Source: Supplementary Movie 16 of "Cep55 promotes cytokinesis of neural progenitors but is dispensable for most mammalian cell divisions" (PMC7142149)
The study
The authors ask whether Cep55 and the ESCRT-III membrane-cutting proteins, which act in abscission (the final separation of two daughter cells) in cultured cell lines, are needed in mouse tissues and primary cells. They delete or deplete these proteins and film dividing neural progenitor cells and fibroblasts.

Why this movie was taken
It belongs to the RNA interference experiments on wild-type neural progenitors, isolated from the cortex of E13.5 mouse embryos and grown attached to a coated glass-bottom dish. The supplied legend is cut off before the treatment; from the matching figure and the preceding control movie, this cell was treated with pooled siRNAs against the ESCRT-III subunit Chmp4B. Single panel, transmitted light (called bright-field; 20x phase objective), greyscale, no fluorescent marker. The printed clock runs from -10 to 1200 min, about 10 min per frame; what time zero marks is not stated. Scale bar 10 µm.

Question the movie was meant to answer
How does a neural progenitor treated with Chmp4B siRNA behave over time, in particular with respect to cell division?

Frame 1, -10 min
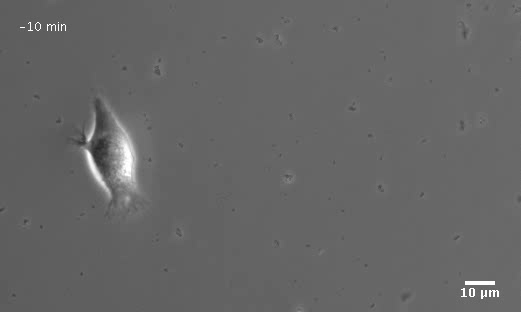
This lone neural progenitor is in interphase, attached to the coated dish and apparently crawling or probing. Its body is a spindle about 40 µm long, with one tapered end, a thin, frayed lamella at the other and a small spiky side process, probably built from actin pushing the membrane outward. A mitotic cell would usually have pulled these in and rounded up. The contrast comes from thickness and refractive index, so the nucleus, DNA and Chmp4B itself cannot be followed, and G1 cannot be told from G2.

In the E13.5 cortex such progenitors divide repeatedly to make more progenitors and neurons. At division the cell rounds up, a spindle separates the chromosomes and an actomyosin ring pinches the cytoplasm down to a thin intercellular bridge packed with microtubules. In cultured cell lines, Cep55 at the midbody helps recruit ESCRT-III, and Chmp4B, its main filament-forming subunit, assembles there to constrict and cut the membrane. ESCRT-III also repairs membranes, reseals the nuclear envelope and sorts endosomal cargo, so depletion could harm the cell in other ways.

The test is whether this cell enters mitosis, furrows and severs its bridge, or whether daughters stay joined, fuse back together or die. How much Chmp4B remains is not visible here.

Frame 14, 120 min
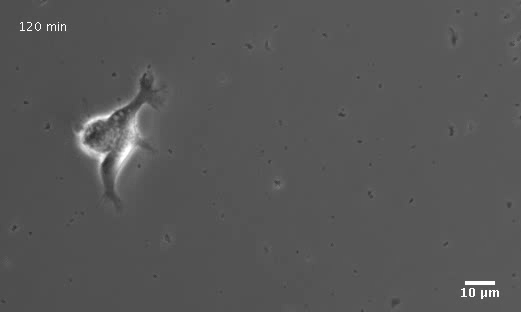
The progenitor has gone through mitosis and furrowed, giving two daughters that remain in contact. It had drawn in its lamella by 0 min and was a thick lemon shape, still tethered at one tip, by 10 min, so at -10 min it was probably in late G2. By 20 min it had elongated to about 30 µm with a waist between two lobes, as expected when the anaphase spindle lengthens and the actomyosin ring contracts. The waist was blunter at 30 to 40 min, and by 50 min a sharp cleft and boundary divided two similar halves, each spreading again at its outer end.

Division up to furrowing therefore still works here, which fits Chmp4B's known late role, although some protein may remain. In the control-siRNA progenitor of the same study, a thin bridge is visible at 20 min and the daughters stand apart by 100 min. Here no such bridge is resolved. The daughters stay pressed together while re-forming actin-rich protrusions, and by 110 min a rounding daughter lies across its spread sister. The pair is thus already later than that one control, but a persistent bridge, completed abscission with simple adhesion, and furrow regression all remain possible.

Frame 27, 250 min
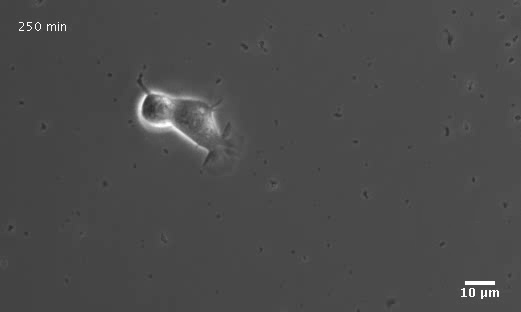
The daughters now behave differently while staying in contact: one spreads and crawls, and the other stays mostly rounded and travels with it. By 130 to 160 min one body has become a compact sphere roughly 10 µm across, while its sister flattens and fans out spiky, probably actin-rich protrusions at its far end. The main event is a pull: from 170 to 200 min the spread daughter reaches forward while the rounded one lags, stretching the pair to about 45 µm at 180 min. Their contact narrows but stays several micrometres wide, and by 210 min the rounded daughter has been brought along, for a net move of about 20 µm. This suggests that the spread daughter's adhesions and contractility haul its sister.

The rounded daughter is probably weakly attached rather than back in mitosis, which would be very early. It puts out short spikes at intervals and elongates at 190 to 200 min, with no clear blebbing or breakdown to indicate death.

About 200 min after furrowing the two have not parted. That fits an uncut bridge, but no thin bridge is drawn out by the pull, and sisters that had completed abscission could simply adhere. Two bodies with a notch argue against complete merging at this stage.

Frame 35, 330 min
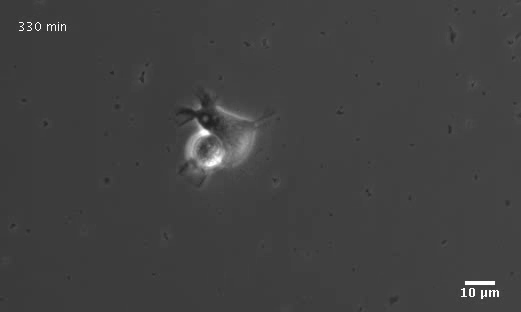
The daughters draw together into one outline and then reappear as two, and the rounded one can probably be followed throughout, so this was close packing or overlap rather than lasting fusion. The notch between them is still clear at 260 min, but by 280 min they share a compact, smooth outline. Within it a dark, rounded body stays visible at the rear end from 270 to 320 min. By 310 to 320 min the outline is a triangle pulled toward spiky, probably actin-rich protrusions at its corners, as if tension ran between separate adhesion sites.

Within the next 10 min, a rounded daughter about 10 µm across stands out near where that dark body lay, against a flatter sister that spreads between several fans. The rounded one seems to have small protrusions beneath it, which would suggest a live, attached cell. It is therefore probably the same sister that was rounded before, though the 10 min steps leave some doubt.

Nearly 300 min after furrowing they remain together, but no bridge is resolved. Their return as two bodies argues against a full merger, but a binucleate cell whose waist widened and narrowed again cannot be excluded, and tether and simple adhesion still cannot be told apart.

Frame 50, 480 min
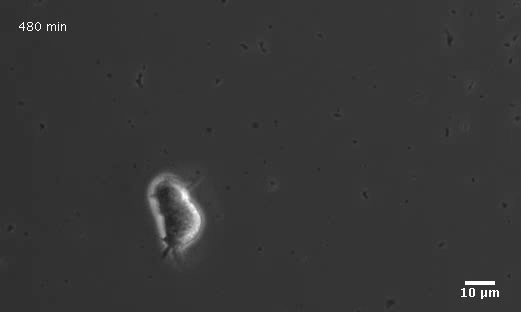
The daughters go through another cycle of packing together, pulling apart and closing up again, this time with both apparently pulling. They round into one smooth oval by 380 min, then reappear by 420 min as a rounded daughter and a larger, spread sister. By 450 min the pair is stretched to about 40 µm, with spiky, probably actin-rich protrusions at opposite outer ends, as if each daughter were gripping the dish and hauling against the other. They keep this grip until 470 min. The contact between them narrows but holds, and by 480 min they have shortened to about 30 µm in a shared outline with only a shallow notch, having moved nearly 30 µm since 330 min.

Failure to part under apparent opposing traction, over 400 min after furrowing, shows that the connection is strong, but not what it is. A Cep55-knockout progenitor in the same study, described there as binucleate, also pulls into two bodies and closes up again, so the repeated two-body form does not by itself rule out shared cytoplasm. That cell draws out a long thin thread between its halves. Here the junction stays several micrometres wide and no bridge is resolved, so an uncut bridge hidden in the contact, incomplete separation, and cadherin-type adhesion between fully separated sisters could each hold them.

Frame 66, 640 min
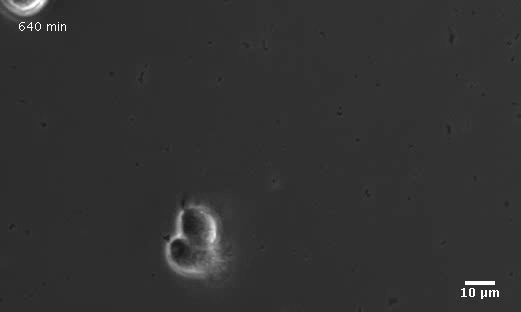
The daughters have stayed two distinct cells, and most of this interval goes to packing together and rearranging rather than pulling apart. They draw into an oval by 510 min, with a faint line across it that is probably the membrane boundary between them, and into a sphere under 20 µm across at 530 min, probably with one sister stacked on the other. By 560 min a sharp boundary divides two similar halves, and the notched pair then turns and loosens.

The 530 to 560 min sequence resembles rounding and furrowing, but a second mitosis seems unlikely: about 500 min is short for a cortical progenitor cycle, only two bodies result, and the line at 510 min suggests the boundary already existed.

At 640 min one sister spreads a spiky, probably actin-rich fan, so it is alive and adhering. The clear boundary weakens furrow regression further. About 600 min after furrowing the sisters remain joined across a broad contact, which could still hide an uncut bridge or be simple adhesion.

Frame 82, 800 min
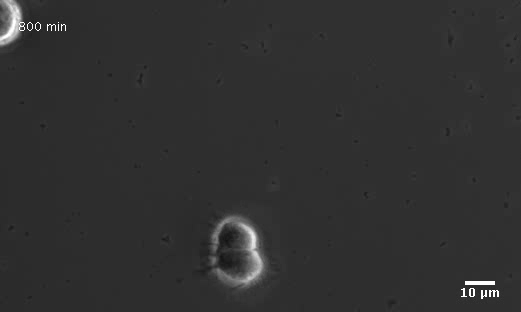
The sisters remain two live cells that pivot as a linked pair, with one brief attempt by one of them to crawl away. Both bear spiky, probably actin-rich protrusions or retraction fibres, and by 690 min a crisp boundary separates them. At 720 min one sister draws out to a tapered tip, stretching the pair to about 30 µm, but by 750 min it has shortened back into a dumbbell, probably after losing its grip. The pair then turns and closes up. Followed from frame to frame, it seems to have made roughly a half turn and drifted only about 15 µm, so uncoordinated pulling mostly becomes rotation rather than separation.

At 800 min a straight boundary crosses the whole contact, the strongest evidence yet against furrow regression, though it cannot show whether a narrow cytoplasmic bridge persists. More than 750 min after furrowing, the broad contact survives another pull, which fits either an uncut tether or adhesion. Neither sister shows blebbing or breakdown.

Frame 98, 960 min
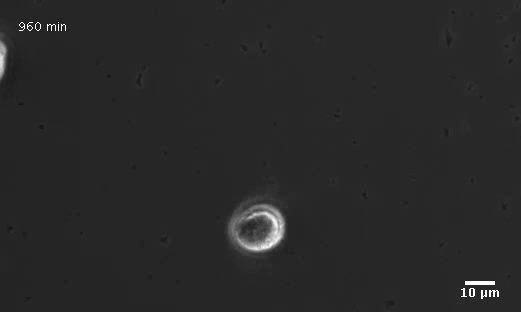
The sisters stay joined through another round of turning, stretching and repacking, and end as one compact body with almost no protrusions. Spiky, probably actin-rich processes grip the dish at 830 min, when a curved boundary sets off one rounded sister. From 880 to 900 min the pair is stretched to about 30 µm. At first one sister lengthens into an oval, and by 890 to 900 min both hold processes at their outer ends, as if pulling against each other, yet they do not part. They shorten by 910 min with the notch still visible, and at 920 to 930 min a rounded sister sits against a broader one across a sharp boundary, so the two remain distinct through the pull.

By 960 min they form a near-sphere about 18 µm across, roughly large enough to hold both cells. Its doubled rim along one side probably marks one sister lying over the other, as at 530 min. The loss of spikes suggests weakened adhesion. Mitotic rounding is also possible, since over 900 min after furrowing is a plausible cycle length for these progenitors. Late fusion or early death cannot be excluded, though no blebbing is visible. The joined state still fits an uncut bridge or simple adhesion.

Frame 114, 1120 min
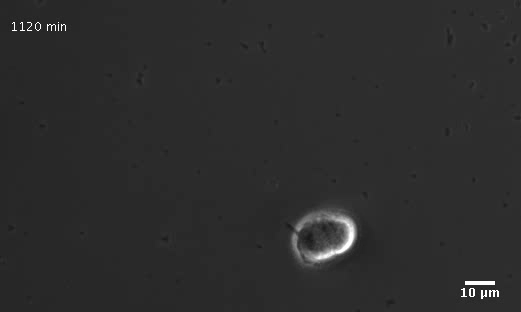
The sisters stay joined as one compact body that repeatedly shows two lobes, although no full boundary between them reappears. A notched, two-lobed outline returns at 970 min, only 10 min after the near-sphere. It shows again at 1080 min, when the body stretches to about 25 µm with a notch and a faint line near its middle, and at 1110 min, when indentations face each other across a waist. Between these moments the body is smooth and rounded, as expected if one sister lies partly over the other, or if one bilobed cell contracts and relaxes.

Short, spiky, probably actin-rich processes are back by 970 to 980 min and reposition around the body, so it is alive and gripping the dish. It moves as a single unit, in bursts of more than 10 µm between 970 and 980 min and again between 1090 and 1100 min. The protrusions, the movement and the brief, reversible waists make the mitotic rounding raised at 960 min unlikely, since mitosis in cortical progenitors normally takes under an hour, although an arrested mitosis cannot be excluded.

Earlier mergers resolved into two bodies, so packing still seems likeliest, but without a full boundary late fusion is harder to dismiss. More than 1,000 min after furrowing, the sisters have not visibly parted, consistent with failed abscission or persistent adhesion.

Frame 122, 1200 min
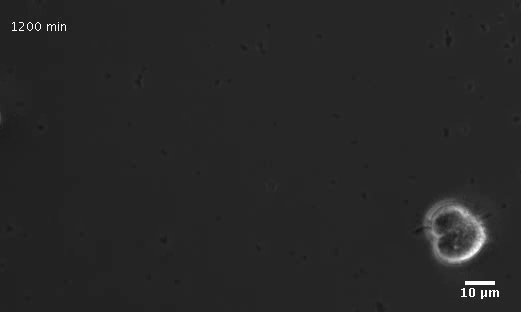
The sisters end the movie still joined, now travelling faster as a single unit. After lingering until about 1130 min, the body covers roughly 60 µm along a curved path by 1200 min. Dark, spiky processes, probably actin-rich protrusions or retraction fibres, persist and reposition around it, so the body is alive and crawling rather than dying.

A flank indentation at 1150 min smooths, and at 1200 min a deep cleft separates two rounded lobes on one side. The cleft reaches only partway, and beyond it the granular interior looks continuous. This fits one sister partly overlying the other, but also a bilobed cell formed by late fusion, which the earlier notes could not exclude. A new one-sided furrow is less likely in a protrusive, migrating body, though one frame cannot settle it.

This progenitor therefore entered mitosis and furrowed, but its daughters have not visibly separated over 1,100 min later. That fits failed abscission after Chmp4B depletion, yet with no bridge resolved, adhesion alone remains possible.

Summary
Division normally proceeds from rounding to furrowing to an intercellular bridge, which ESCRT-III filaments containing Chmp4B cut in cultured cell lines. This progenitor, spread at -10 min, rounded by 10 min, elongated with a waist by 20 min and formed two similar halves by 50 min, so mitosis and furrowing worked. The daughters then stayed together. At 130 to 250 min one crawled on spiky, probably actin-rich protrusions and hauled its rounded sister along, stretching the pair to about 45 µm at 180 min. They repeatedly packed into one outline (280, 380, 530 min) and reappeared as two bodies (330, 420, 540 min). Further stretches at 450, 720 and 880 to 900 min failed to part them, and boundaries crossed their contact at 560, 680, 800 and 930 min. From 960 min they formed one compact body, with two lobes showing again at 970, 1080 and 1110 min. It travelled roughly 60 µm between 1130 and 1200 min and ended bilobed. Neither clear death nor a second division was seen.

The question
The movie answers partly. The progenitor, inferred to be Chmp4B-depleted, entered mitosis and furrowed (10 to 50 min), but its daughters did not visibly separate by 1200 min. In the study's control-siRNA movie, a thin bridge is visible at 20 min and the daughters stand apart by 100 min; in E13.5 cortical explants, midbody microtubules disassemble about 47 min after the midbody forms (PMC9603694). The contrast fits failed or long-delayed abscission. However, no bridge or midbody is resolved, and even at 45 µm the contact did not thin to a thread, so adhesion between severed sisters remains possible. Distinct bodies and boundaries argue against an early, complete merger, but the study's binucleate Cep55-knockout progenitor also pulls into two bodies and closes again, so shared cytoplasm is not excluded. In the mouse brain, Cep55 loss makes about a quarter of neural stem cell divisions fail, giving binucleate cells (PMC9603694). One cell, without a measure of remaining Chmp4B, cannot establish the cause; many tracked divisions with both siRNAs are needed.

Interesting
1. The sisters differed at 130 to 250 min: one spread and migrated, the other stayed rounded. This could reflect unequal adhesion or different fates. The difference is clear, but fate is a guess. Fate markers such as Pax6, Tbr2 and Tuj1, with more tracked pairs, would test it.

2. Pulling became rotation (640 to 800 min), as if two poorly coordinated cells shared a pivot. The turning is fairly certain, the mechanism uncertain. Traction-force microscopy with membrane and microtubule labels, then laser cutting of any bridge or blocking cadherins, would distinguish tether from adhesion; dye passing from one half to the other would reveal shared cytoplasm.

3. The pair lost its broad lamellae and became compact, yet moved fastest at the end, at about 8 to 9 µm per 10 min against 2 to 4 µm for most of the movie. Altered integrin trafficking after ESCRT-III loss, ageing culture or light damage could reduce spreading. The change is clear, its cause unknown. Control pairs filmed alongside, integrin staining and siRNA-resistant Chmp4B rescue would test this; a nuclear label would also show whether the late body is one binucleate cell or two.

